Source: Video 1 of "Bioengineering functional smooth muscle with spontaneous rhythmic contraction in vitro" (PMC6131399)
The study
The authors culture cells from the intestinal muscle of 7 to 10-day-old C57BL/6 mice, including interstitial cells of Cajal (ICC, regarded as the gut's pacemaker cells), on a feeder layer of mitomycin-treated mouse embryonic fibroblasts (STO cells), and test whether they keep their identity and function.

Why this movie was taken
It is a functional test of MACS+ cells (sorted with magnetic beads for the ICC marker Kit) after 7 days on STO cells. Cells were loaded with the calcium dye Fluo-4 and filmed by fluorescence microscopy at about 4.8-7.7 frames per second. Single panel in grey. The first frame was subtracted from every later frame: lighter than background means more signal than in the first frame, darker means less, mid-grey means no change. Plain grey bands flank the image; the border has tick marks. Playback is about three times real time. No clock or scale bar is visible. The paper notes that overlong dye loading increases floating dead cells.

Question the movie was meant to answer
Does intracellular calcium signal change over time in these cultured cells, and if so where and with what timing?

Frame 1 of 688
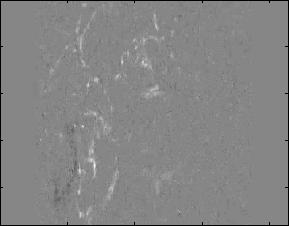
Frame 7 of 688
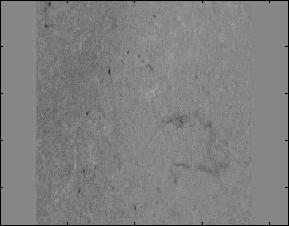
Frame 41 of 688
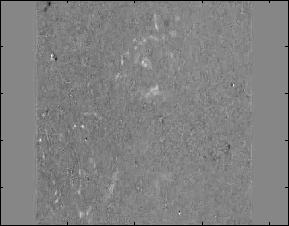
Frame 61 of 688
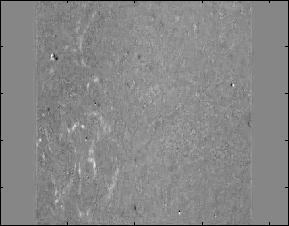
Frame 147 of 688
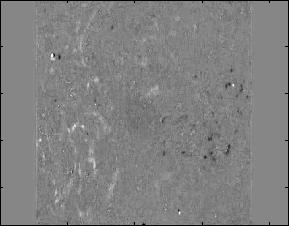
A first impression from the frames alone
Every group has a mirror-image calcium waveform (fast darkening, slow lightening), suggesting that dark may mean more calcium. Seen: curved processes, central-upper cells and far network all darken within a few frames, return over about twenty, and spend most of the cycle at the light end. This holds whether the group sits above grey (curved) or below it (far network). Drifting bodies are also dark. Established: calcium transients normally rise quickly and clear slowly, and dye-filled dead cells would add light. Inference: one inverted display scale explains all of this, with the reference taken while the curved group was firing and the far network was resting. The alternative is unusual biology, with calcium held high and dumped briefly. It decides whether the ordered darkening is a wave of release or of clearance.

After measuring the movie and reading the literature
Dark means more calcium in this movie
In this one movie the gut pacemaker cells darken fast and lighten slowly because the greyscale is inverted, so each darkening is an ordinary calcium rise; the authors' code legend says this, while their video caption says the opposite.

The first reader saw gut pacemaker cells darken quickly and lighten slowly, and suspected that darker means more calcium. Both hold in this movie, and the source paper already supplies the answer.

What could not be settled comes first. The unsubtracted recording is not supplied, and matching the authors' plotted trace to individual patches by event timing failed. None of the three other movies is a subtracted calcium recording, so repetition is untestable.

The waveform is robust. Darkening takes a median of 6 movie frames and lightening 22-26 in the three groups, with lightening slower in 11/11, 11/11 and 10/10 cycles. All 62 rhythmic patches share the asymmetry, and all 62 spend most of the time on the light side. At pixel level 3% of rhythmic pixels disagree; non-rhythmic pixels show no bias. Flicker does not produce it: a background box stays within about two levels while cells swing 30-40.

The polarity can be fixed from the display. The deposited code subtracts a reference, adds 31 and draws it with an inverted gray map. Zero change should be 133.6, or 121.4 without inversion; side bands and the near-flat frame 3 are at 134. The Supplementary Fig. 7 legend says increase is black, and PMC4259486, the code's origin, uses the same convention. Fig. 2f plots upward peaks that mostly rise fast and fall more slowly. The contrary item is the Video 1 caption; I infer that it is mistaken.

The odd baselines follow. The code subtracts its third frame. The curved and central groups fall from +24 and +27 at frame 1 to about -1 at frame 3, while the far network is at its light extreme. The reference thus caught two groups at peak and one at rest. White curved processes are resting cells.

The darkening is therefore calcium rising. Assuming 0.1 s per frame, the rise is about 0.6 s, decay 2.2-2.6 s and period 5-6 s, similar in scale to colonic ICC waves of about 2.1 s at 15 per minute. The cellular mechanism was not tested.

The claim about drifting bodies is narrower than first written: strong non-rhythmic blobs were 125 dark and 33 light detections, 31 of the light ones at one spot. That dark bodies are dye-bright floating cells is inferred. No new biology remains; the useful residue is a reversed caption.

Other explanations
1. Literal caption polarity (light = more), calcium held high and dumped briefly. For: the caption. Against: code, zero level 134, Fig. S7 legend, Fig. 2f, earlier paper. About 1-2%.

2. Normal polarity but movie reversed in time. Reversal could give fast darkening and slow lightening, but brief ordinary transients would then leave cells mostly dark; 62 of 62 patches are mostly light, and the code writes frames forwards. Under 1%.

3. Field flicker, bleaching or focus change. The field median does vary (105-145), but the asymmetry survives local background subtraction, a control box stays within about 2 levels while cells swing 30-40, and groups dip at different frames. The curved group's light level rises from 37 to 42, but the other groups barely drift: no proof either way. Under 1%.

4. Movement making paired light/dark edges. May explain the fixed white spot with dark neighbours, but not the same-sign asymmetry in 62 of 62 rhythmic patches. Under 1%.

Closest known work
Nearest, opened at passages: PMC4259486, which the supplementary code names as its origin. Same: Fluo-4, first-image subtraction, MATLAB gray, 'increase (black), decrease (white)', and videos where black is raised calcium. Differs: rat muscle strips and cells, every 4th frame, no conflicting caption in the passages read.

PMC7806270, opened at passages: GCaMP6f in mouse colon submucosal ICC. Same: rhythmic propagating calcium waves shown as fluorescence increases, about 15 per minute and about 2.1 s long. Differs: intact tissue, another ICC class, genetic sensor.

PMC5931477: search result only, not opened.

Left as new: no biology; only that the Video 1 caption reverses the display polarity.

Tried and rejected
- Matching Fig. 2f peak times (read by eye) to patches: failed; best r 0.44 with dark as up, 0.41 literal, shuffled-interval null up to 0.50. Fig. 2f supports polarity by shape and legend only.
- 'All moving bodies are dark': narrowed. Non-rhythmic strong blobs were 125 dark and 33 light detections, 31 of the light ones at one fixed spot. Displacement of a bright object could explain that spot; not shown.
- Bleaching as proof of polarity: light-level drift was clear only in the curved group (37 to 42), about 1 level or less in the others.
- Shot-noise polarity test: not run, because compression and subtraction would confound it.
- 3% of periodic pixels had non-negative derivative skew; no patch did.

